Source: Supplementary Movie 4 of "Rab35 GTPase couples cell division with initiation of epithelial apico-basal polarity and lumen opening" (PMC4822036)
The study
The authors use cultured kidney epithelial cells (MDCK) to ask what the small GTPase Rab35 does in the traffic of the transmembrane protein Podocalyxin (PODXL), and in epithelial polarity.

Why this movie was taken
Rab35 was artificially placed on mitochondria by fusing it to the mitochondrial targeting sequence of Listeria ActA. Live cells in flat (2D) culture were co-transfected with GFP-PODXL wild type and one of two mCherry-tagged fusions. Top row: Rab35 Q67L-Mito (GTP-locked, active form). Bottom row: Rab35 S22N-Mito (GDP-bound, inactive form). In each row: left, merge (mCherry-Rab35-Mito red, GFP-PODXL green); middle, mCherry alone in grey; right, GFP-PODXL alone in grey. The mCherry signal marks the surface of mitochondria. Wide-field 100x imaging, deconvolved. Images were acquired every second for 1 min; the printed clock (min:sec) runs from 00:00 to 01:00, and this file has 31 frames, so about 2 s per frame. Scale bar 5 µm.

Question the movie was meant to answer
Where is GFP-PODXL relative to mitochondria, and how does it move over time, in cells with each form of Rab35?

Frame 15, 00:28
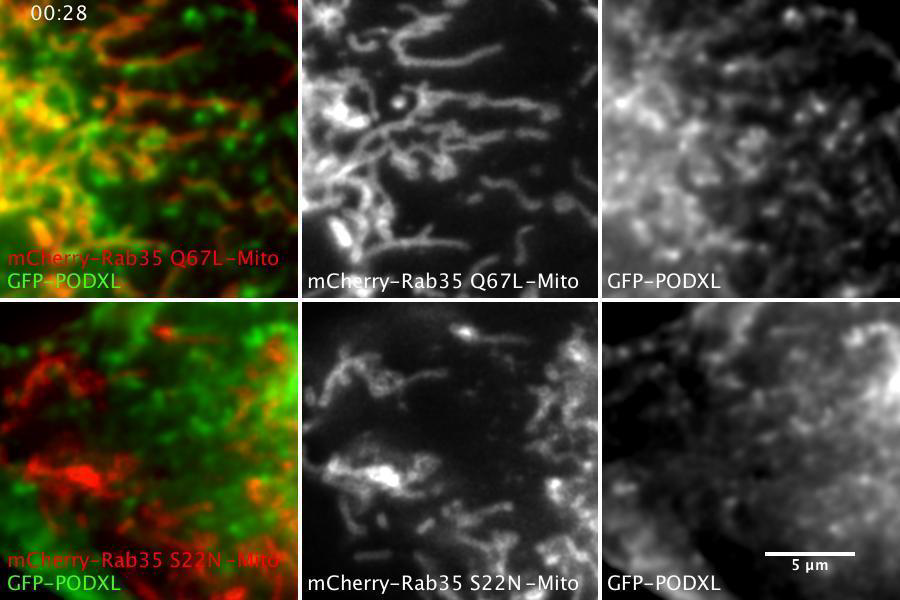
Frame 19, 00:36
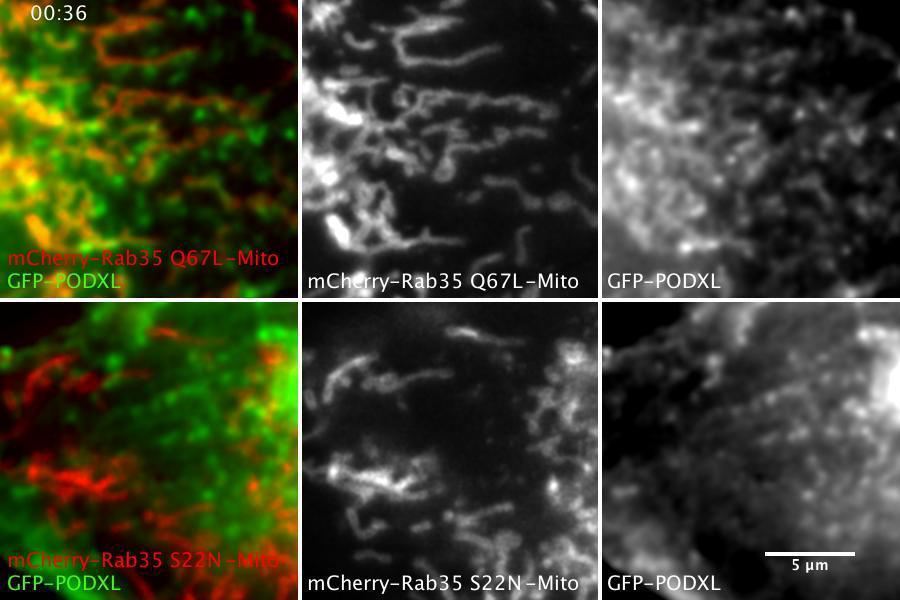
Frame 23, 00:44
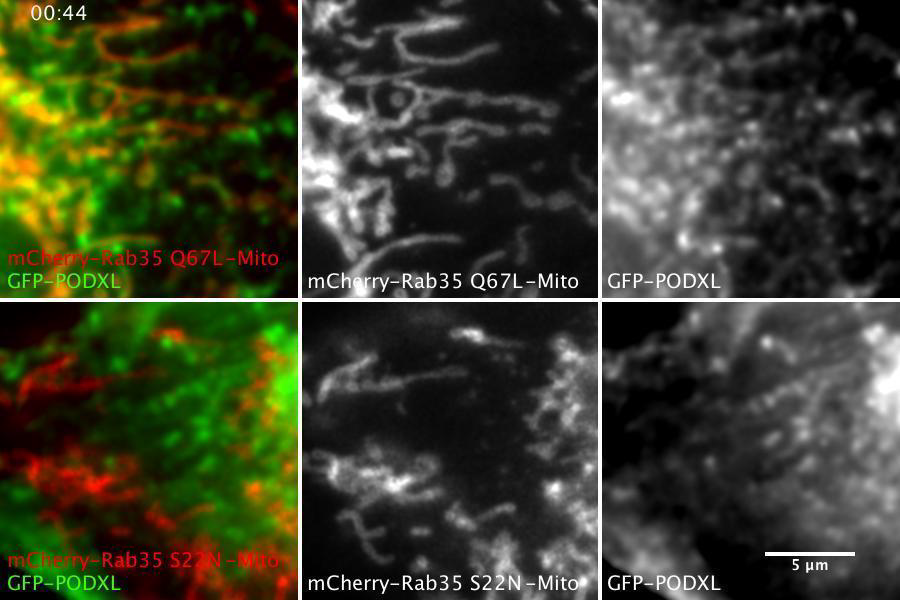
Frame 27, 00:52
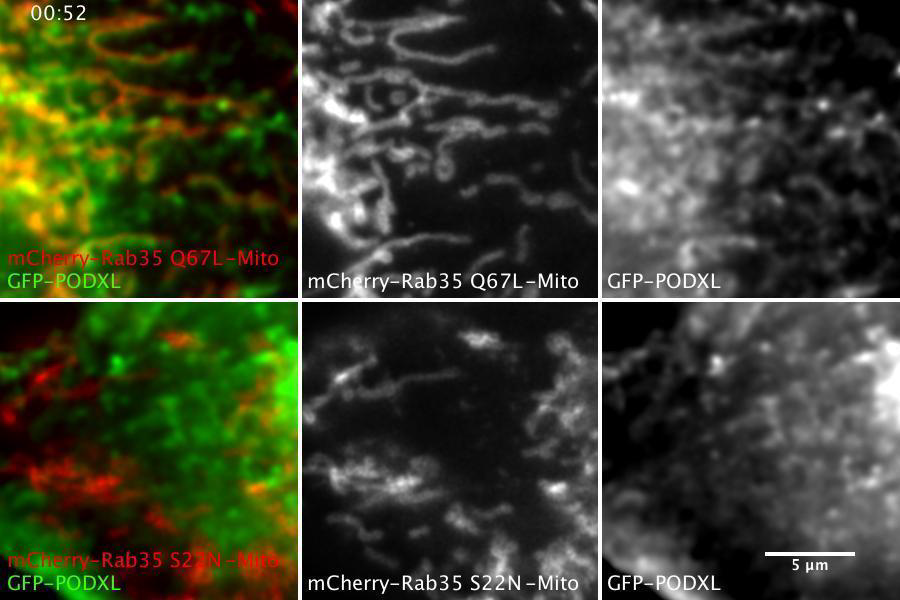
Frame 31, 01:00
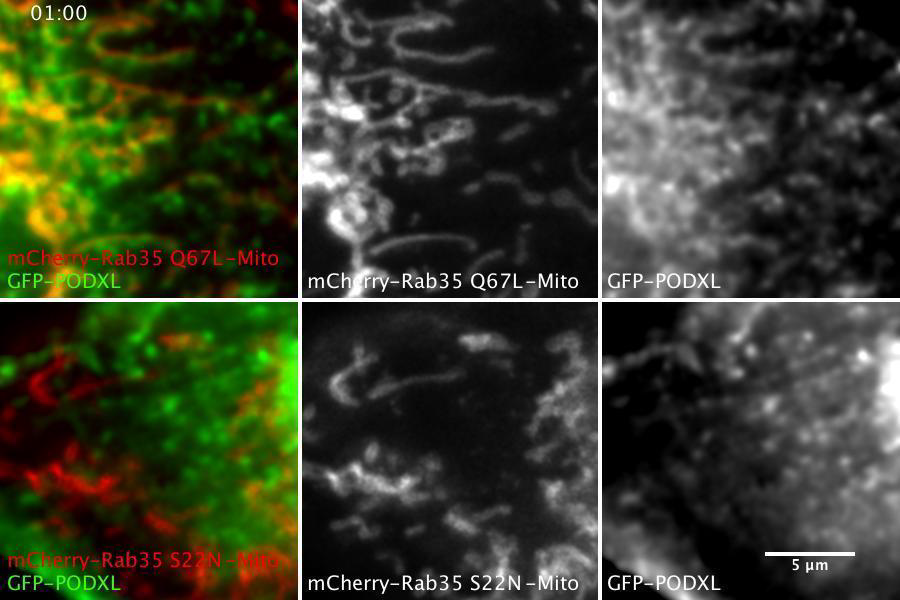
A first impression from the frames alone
Active Rab35 loads PODXL unequally on mitochondria of one cell. Seen: the lone tubule and the lower tubule carry almost continuous PODXL lines. The long central tubules carry plainly visible Rab35 fusion but only scattered PODXL beads, and they stay Rab35-dominated in the merge. If the GTP-locked Rab alone set capture, PODXL should scale with Rab35. Inference: limited carrier supply, uneven partner recruitment, or a difference between mitochondria (age, lipid, contact sites) also limits capture. Depth differences could contribute.

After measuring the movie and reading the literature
Patchy cargo capture on Rab35-coated mitochondria
In the one kidney cell filmed with active Rab35 on its mitochondria, nearly all mitochondria measured carry Podocalyxin in patchy, changing amounts that loosely follow Rab35, and the movie cannot show whether some mitochondria are truly favoured.

Active Rab35 on mitochondria is known to capture Podocalyxin carriers. The first reader saw continuous Podocalyxin on two tubules, only beads on long central ones, and inferred a limit beyond Rab35. The decisive test, raw PODXL against Rab35 per mitochondrion without out-of-focus light, cannot be run on this deconvolved, display-scaled wide-field movie of one Q67L cell.

What is seen supports part of the observation. In frames 14-25 the lone and lower tubules are evenly labelled and central1 is patchy (CV 0.39, 0.31, 0.82). But the long, Rab35-rich upper tubule is also nearly continuous, so length and Rab35 level do not divide loaded from unloaded. GFP is offset by 2-3 pixels in all 31 frames. After correction, GFP excess is positive in 93% of 506 tubule-frames and rises with mCherry quartile (12, 21, 22, 30). The single S22N cell gives none. Displacing GFP removes both excess and correlation.

The scaling is loose. With seven named tubules as units it is not significant (rho 0.57-0.64, p 0.12-0.18). At similar mCherry, the lone tubule carries 30 grey levels while three others carry 10-17, though 10-15 is near the clutter null. This is the best evidence for the reader.

Against a fixed preference, the lone tubule was below central1 in 6 of 6 early frames and above in 17 of 18 later ones. The later count falls to 12 with a position-tolerant measure, and to 0 for raw GFP. A ring background made the two equal. Raw GFP on the lone tubule stayed near 55 while its flanks fell from 36 to 20: it stood out as its surround darkened. Whether carriers nearby were captured or haze moved away is untested.

Inference: discrete vesicles decorate this cell's Rab35-coated mitochondria incompletely and changeably, and uneven clutter exaggerates the contrast. Supply, partners and mitochondrial identity were not measured, so I answer 'cannot tell' on a second limiting factor. The paper already describes dotty Podocalyxin on smooth Rab35 staining, visible in Fig. 5a,l, and Supplementary Fig. 5b shows dots of Rab11 likewise. Rerouted TPD54 shows undecorated stretches that shrink with time. What remains new is a set of numbers from one cell, of low interest. Raw confocal stacks of many cells, with an independent mitochondrial marker, would decide.

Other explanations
1. Limited carrier supply or local encounter history (about 0.4 as a contributor). For: unequal load at similar mCherry, patches, change over time. Against: none measured; supply was not varied, so untested.
2. Lasting difference between mitochondria (partners, age, lipid, contact sites), about 0.12. For: lone against the three dim tubules at similar mCherry in frames 14-31; persistent central1 gaps. Against: order reverses within the minute at nearly steady bleach-normalised mCherry on lone (62 to 52). No marker; untested.
3. Depth, haze and free carriers (about 0.5 as a contributor). For: flank GFP 75 lower, 37 central1, 20 lone; the lone-central1 difference depends on the background rule, 28.7 against 28.6 with a ring background, 38 against 25 with normal profiles. Against: similar mCherry widths, nearly flat sharpness. No z information.
4. Channel offset (small contributor). Real in 31/31 frames, but correction changes central1 only 22.6 to 25.1 and lone 33.8 to 38.1.
5. Bleed-through of mCherry (about 0.03). S22N shows no GFP excess at any mCherry quartile.

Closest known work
Nearest: PMC4822036 (source, opened): same constructs and movie; dotty, patchy PODXL on smooth Rab35. Left as new: only the per-tubule numbers of one cell.
PMC7039206 (opened at passages): TPD54 rerouted to mitochondria; captured vesicles per perimeter rise with time and undecorated lengths shrink. Same: incomplete, time-dependent decoration. Differs: inducible, another bait, EM.
PMC7360120 (opened at passages): mito-ELKS1 gives about 3-fold more vesicles at mitochondria; no between-mitochondria comparison in passages read.
PMC5267433 (opened at passages): weak capture by some golgin constructs at higher expression, so dose matters.
PMC6639074 (not opened, abstract only): mitochondrial GTPases recruit effectors.

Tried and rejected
Uncorrected overlay. Single background rule: results differ between rules, so all are reported. Bleed-through. Chance overlap and position gradient. Frame repeats and global focus drift. Proven filling of the lone tubule: not accepted, raw GFP flat. Strict proportionality to Rab35: not established, n = 7 non-significant. The lone kymograph loses its left end after about frame 20. Literature searches found no per-mitochondrion load comparison.

